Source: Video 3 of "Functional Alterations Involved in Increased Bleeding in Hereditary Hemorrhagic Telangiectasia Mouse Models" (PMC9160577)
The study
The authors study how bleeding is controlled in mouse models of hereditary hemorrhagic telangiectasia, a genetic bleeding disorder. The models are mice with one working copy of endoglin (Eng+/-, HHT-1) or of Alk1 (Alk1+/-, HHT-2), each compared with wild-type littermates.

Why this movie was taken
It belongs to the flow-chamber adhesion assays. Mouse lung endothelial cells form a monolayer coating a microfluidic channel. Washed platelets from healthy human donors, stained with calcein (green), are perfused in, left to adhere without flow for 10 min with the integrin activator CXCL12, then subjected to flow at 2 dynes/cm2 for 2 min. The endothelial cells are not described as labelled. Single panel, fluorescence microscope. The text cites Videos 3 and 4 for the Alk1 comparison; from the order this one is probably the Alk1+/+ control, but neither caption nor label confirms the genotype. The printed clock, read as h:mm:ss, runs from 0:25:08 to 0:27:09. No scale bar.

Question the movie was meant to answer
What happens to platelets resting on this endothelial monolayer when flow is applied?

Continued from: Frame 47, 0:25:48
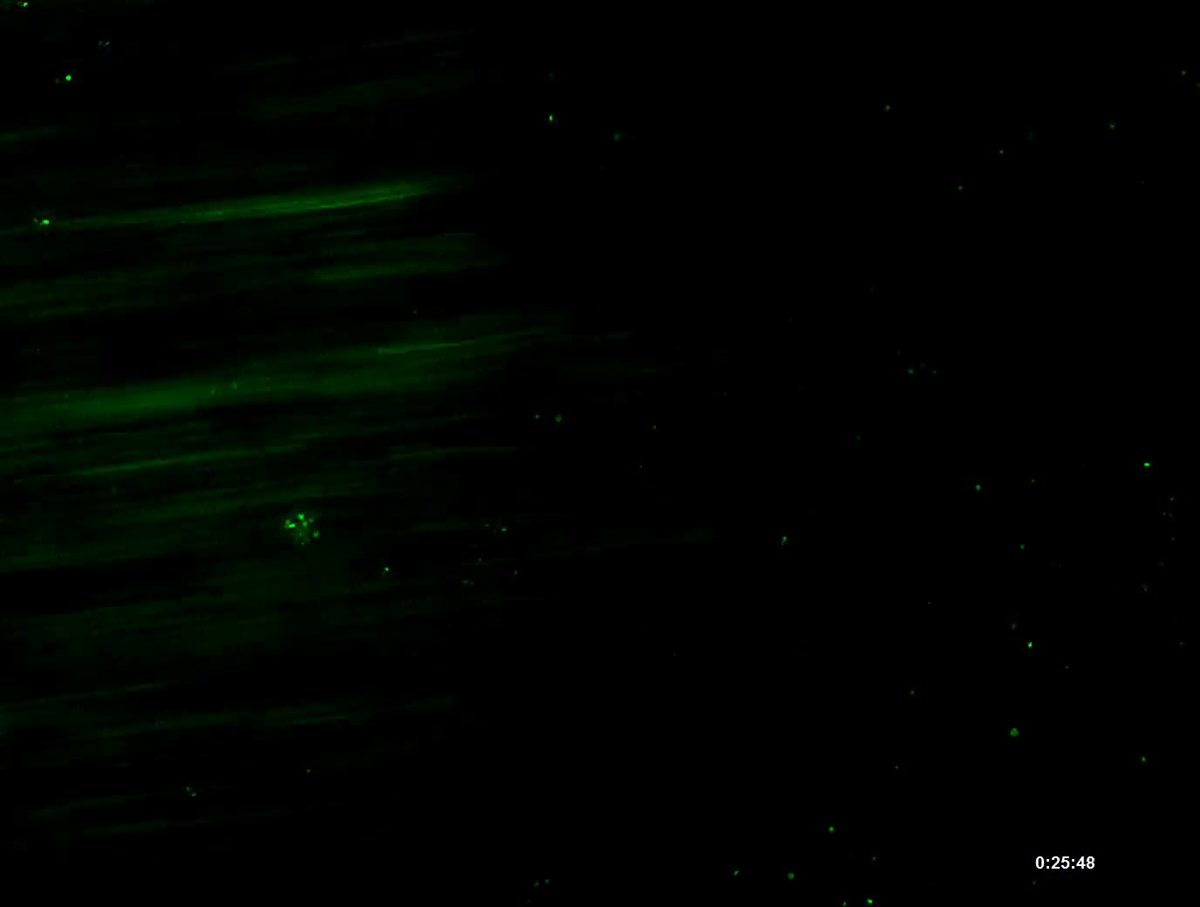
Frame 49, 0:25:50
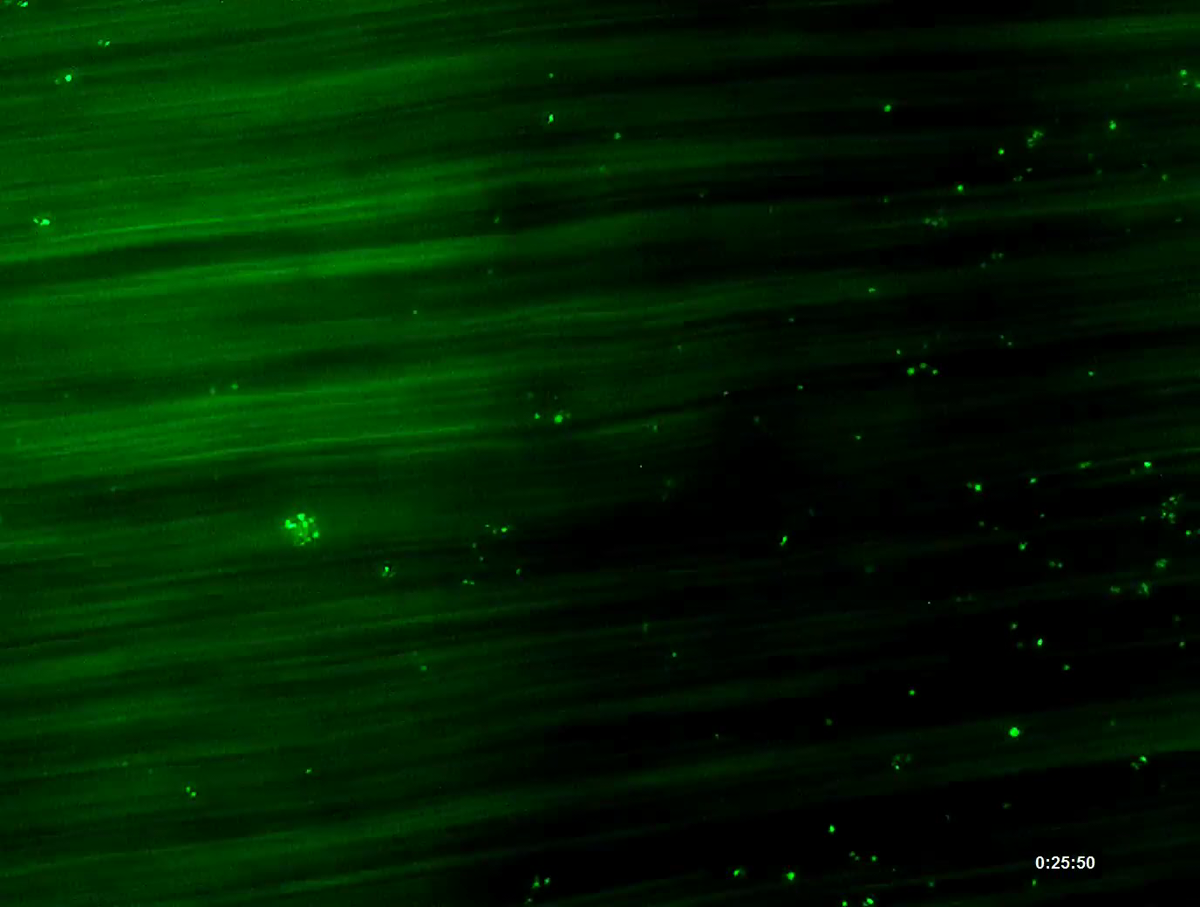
The bound platelets mostly hold through another two seconds of flow, with at least one contact slipping. Far downstream, a bright platelet barely moves for the first second, then shifts about one of its own widths along the flow, while single neighbours do not shift. Such a step after a near-pause suggests that a few bonds failed together; whether new integrin bonds catch it again can't yet be told. The studded patch and most bright platelets around it keep their places.

Fixed and moving cells brighten together, again an imaging change, so the many faint platelets now visible are not new captures. They show that adhesion is clustered: several small, loose groups sit far downstream, some roughly rounded like the patch but sparser. Individual endothelial cells may differ in stickiness, though early platelets recruiting others would also produce groups. Streaks of suspended platelets reach the downstream edge, so washout remains incomplete.

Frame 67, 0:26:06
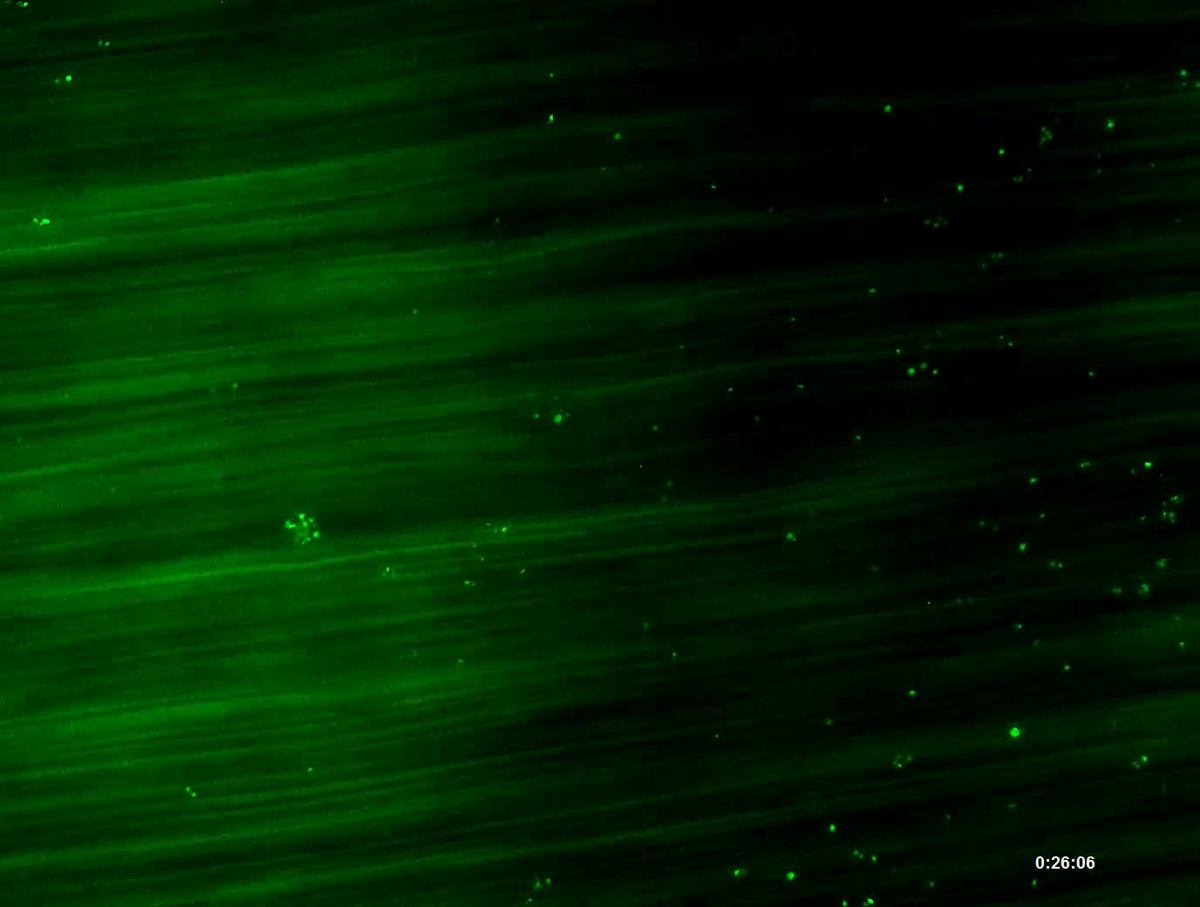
The adherent population has settled into slow attrition: across some 16 seconds of continuous flow most platelets hold, a few slide and only a handful let go. The studded patch, the bright pair upstream of it and most downstream platelets keep their places. At least two bright downstream platelets are lost in different ways. One goes abruptly at about 0:25:56 without creeping first, and its faint companion disappears with it, so the two were probably joined. Another, the one that had just slipped, slides two to three widths more, halts briefly near a fixed platelet and is gone by about 0:26:04. Losses this scattered suggest that the weakest contacts fail one by one, rather than a whole endothelial region losing its grip.

The longest slide belongs to a single platelet downstream of the studded patch, which covers about four widths without leaving. The mobile downstream cluster advances by about one or two widths, far slower than before, and a platelet near mid-field shifts about one. All this is probably at around a micrometre per second or less, consistent with bonds failing and re-forming. I see no growing aggregate despite the steady supply of cells, so recruitment by bound platelets looks weak here. Washout remains incomplete; the fixed edge where the streaks fade is probably optical.

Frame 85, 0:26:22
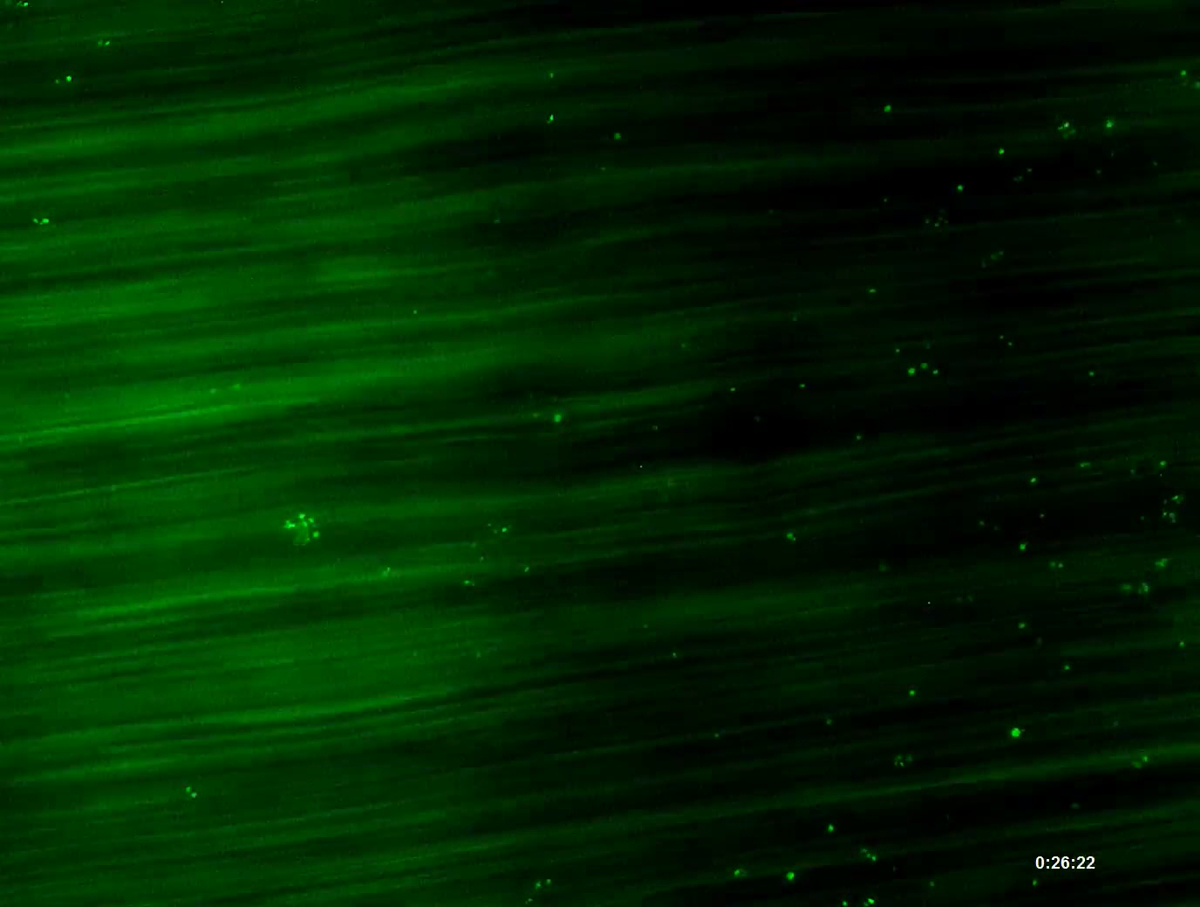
The adherent population keeps eroding slowly at its weakest contacts while most platelets hold through another 16 seconds of flow. The studded patch, the bright pair upstream of it and most downstream platelets stay put. At least two small single platelets, one near mid-field and one below the patch, are no longer seen and have probably detached. Far downstream another disappears from its place at about 0:26:14, and within two seconds one of similar brightness sits six or seven widths farther along the same line, where it stays. It was probably the same platelet, let go and then caught again by fresh bonds, though a loss matched by a new arrest would look alike.

The mobile cluster far downstream advances two to three more platelet widths, mostly in two steps with pauses between, and nears a platelet that has not moved. Its members keep together and draw into a tighter group near the end, as if it turned or its trailing platelets caught up. A bright platelet near the downstream edge stays fixed for most of the interval, then slips about two widths, a delayed partial failure. The long slider beyond the patch goes about two more widths and almost stops. In two other places, one platelet closes on a stationary companion without visibly dislodging it.

Suspended cells still stream past, so washout remains incomplete.

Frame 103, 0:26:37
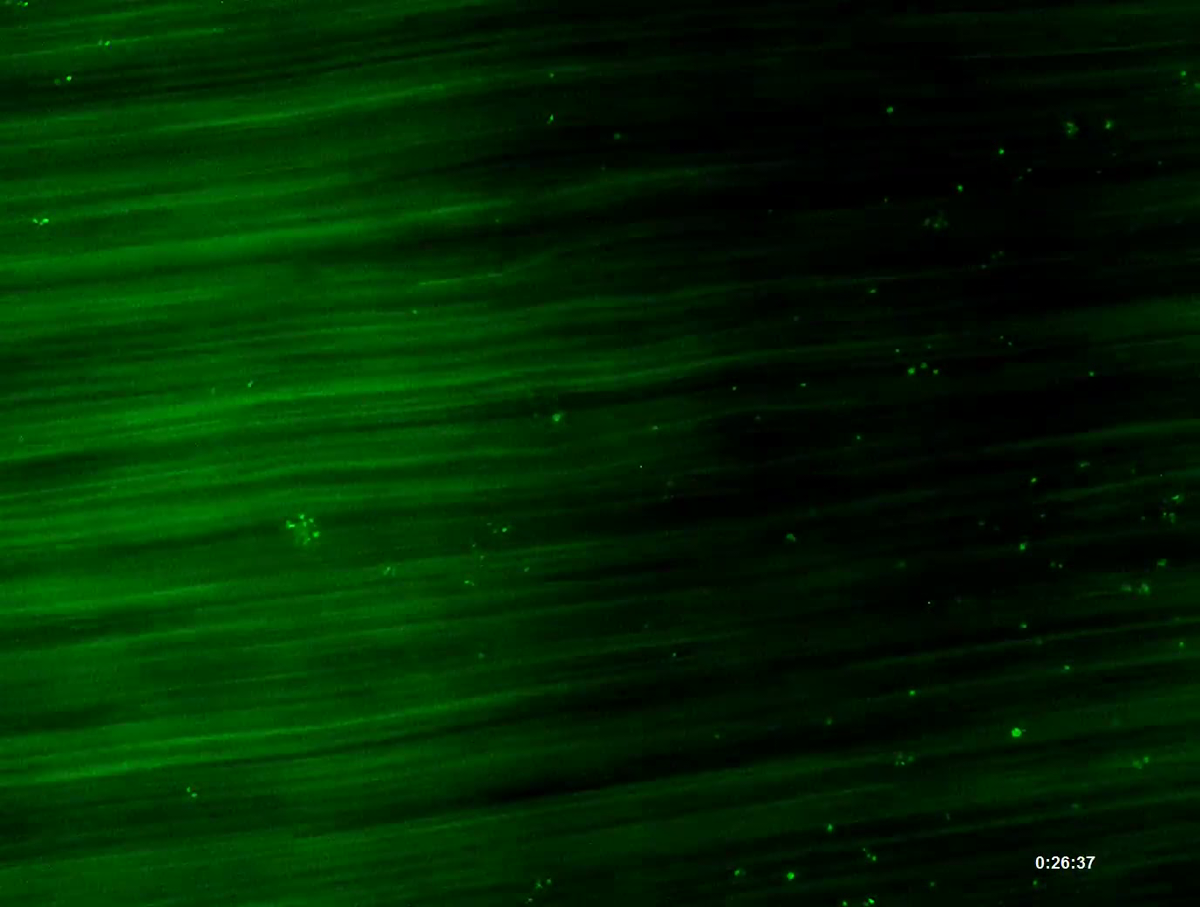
The adherent platelets are now close to a stable population: most hold through another 15 seconds of flow, and the remaining yielding is confined to a few contacts. The clearest slip is in a small pair upstream of the studded patch. Its leading platelet barely moves for about five seconds, slips one to two widths along the flow within the next two or three, then stays put for the rest of the interval, while its trailing companion does not move. This stop in open space shows that a neighbour isn't needed to halt a slip; new bonds to the endothelium ahead are the likeliest brake.

The clearest loss is the bright platelet near the downstream edge that slipped in the previous interval. It holds its new place for several seconds, then vanishes at about 0:26:26 while a fainter neighbour stays. It therefore failed in two stages, and its second hold did not last.

The mobile cluster far downstream advances less than one more width, roughly a quarter of its former pace, and still falls short of the fixed platelet ahead. I see no clear new capture, although suspended cells still stream past.

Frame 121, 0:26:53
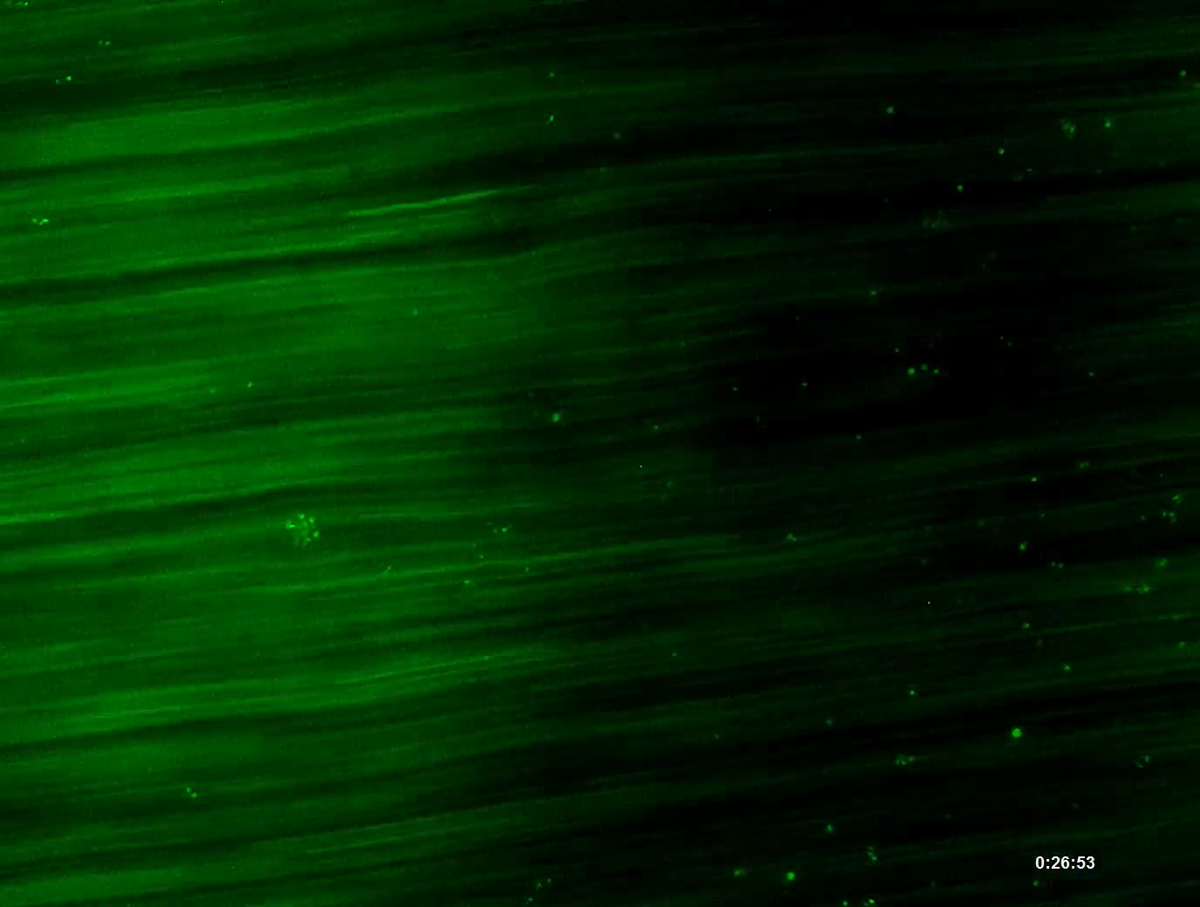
The adherent platelets have reached a near plateau: through another 16 seconds of flow I see no clear detachment, capture or long slide. The studded patch, the pair upstream of it, the platelet near mid-field and almost all brighter cells downstream keep their places. Any movement, including that of the formerly creeping downstream cluster, stays within about a platelet width. The patch brightens briefly as a dense lane of suspended cells crosses it, then looks as before, so it gained no obvious platelets.

After the abrupt clearance and slow attrition, this quiet suggests that flow has largely selected the platelets with enough bonds to share the drag. The survivors may also have strengthened their grip through integrin clustering or spreading, but calcein cannot show that. A few faint cells are harder to see, too ambiguous in this background to count as losses.

Suspended platelets still stream past without accumulating, so stable adhesion here does not visibly lead to thrombus growth. Washout remains incomplete.

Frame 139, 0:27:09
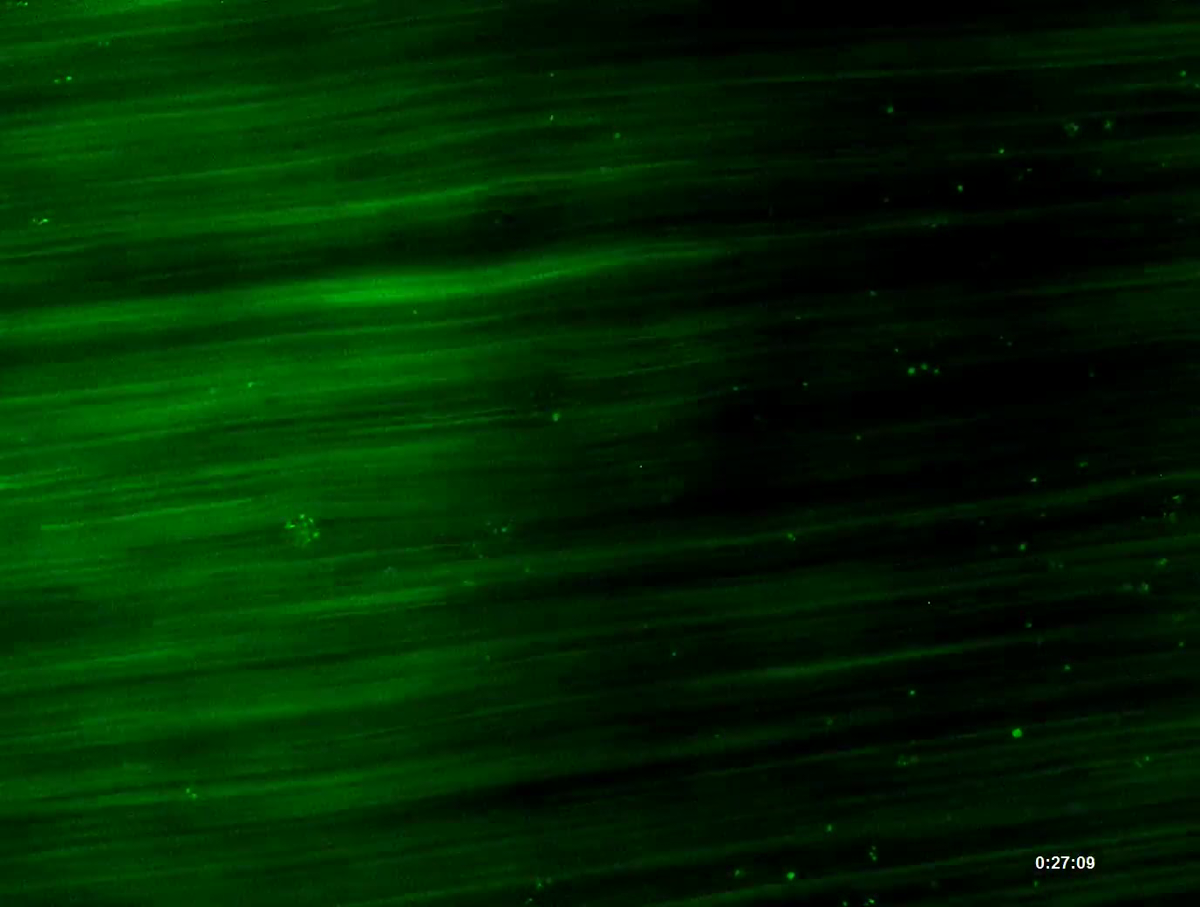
The adherent platelets hold their plateau to the end of the run: over these last 16 seconds I see no clear loss, firm capture or long slide. The studded patch, the pair near the upstream edge, the mid-field platelet and nearly all brighter downstream cells keep their places. The formerly creeping downstream cluster shifts by less than a platelet width and still falls short of the fixed platelet ahead. Some faint cells look dimmer or brighter as lanes of suspended platelets pass, which I don't count as exchange.

So flow sorted these platelets: most, merely settled or weakly held, left almost at once; marginal contacts then slipped or failed one by one; and a sparse, patchy minority remained, probably those with enough integrin bonds to share the drag. Despite a continuing supply of cells, no thrombus grew. Because suspended platelets still stream past, washout is unfinished and the survivors are not purely the originally settled cells. This movie alone can't show what Alk1 contributes.

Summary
Platelets stay on endothelium only if they have enough bonds to share the drag of flow. Here CXCL12 probably primed integrins such as αIIbβ3, while the endothelium supplied, or failed to supply, ligands. At 0:25:08 roughly 2,500 calcein-loaded platelets lay on the unlabelled monolayer. Brief jolts and a slow drift, not in the later flow direction, from 0:25:10 to 0:25:15 showed that most were loose, while a minority held still. Sustained flow appeared by 0:25:16 and cleared about 95% of them, leaving a little over a hundred compact spots. From 0:25:18 suspended platelets streamed in from upstream, and at least thirty arrested downstream of mid-field by 0:25:34, most in the first ten seconds. Until about 0:26:37 marginal contacts failed one by one: some cells vanished, while others slid and stopped, as expected when bonds break and re-form. From then to 0:27:09 the bound population was nearly stable, patchy and without visible thrombus growth. Suspended platelets were still passing at the end.

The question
The movie answers it partly. Most resting platelets are swept away within a second or two of sustained flow, and about one in twenty resists. Frames 0:25:15 and 0:25:16 show the change; platelets that stay put are as bright in the second, so dimming does not explain it. Frames 0:25:40, 0:25:50 and 0:27:09 show slow slipping and loss around platelets that hold. A final retained fraction is out of reach. Late arrivals replaced many of the early losses and mix with the original cells. The signal of unmoving platelets also roughly halves between 0:25:50 and 0:27:09, so fading could pass for detachment of faint cells. Alk1's role needs the matched genotype comparison.

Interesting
1. About a dozen platelets stud one rounded object from 0:25:16 to the end, and the stream bends around it. It may be a rounded, activated or dying endothelial cell. I am fairly sure that it protrudes, unsure what it is. Test: label endothelial membranes, annexin V, von Willebrand factor and P-selectin.

2. A downstream group of about half a dozen platelets holds until about 0:25:25, then travels together for nearly a fifth of the field's length. It covers most of that by 0:25:50, creeps in steps and stops at about 0:26:37. Its members rearrange as it goes, so a loose rounded cell carrying platelets and rolling is my best guess. Re-anchoring of that cell, or growing numbers of bonds, could stop it. The movement and slowing are clear, the cause a guess. Test: track it with labelled endothelium, with and without αIIbβ3 blockade.

3. Capture comes mostly in the first ten seconds of the stream and then nearly ceases, and bound platelets build no thrombus despite abundant supply. The best sites may fill, faster flow may shorten contacts, or CXCL12 may be diluted; endothelial nitric oxide, prostacyclin and CD39 may also restrain growth. I am fairly sure of the early burst, less of how fully capture stops, because the signal fades. Test: hold flow constant with and without CXCL12 in the stream, and block each endothelial inhibitor separately.

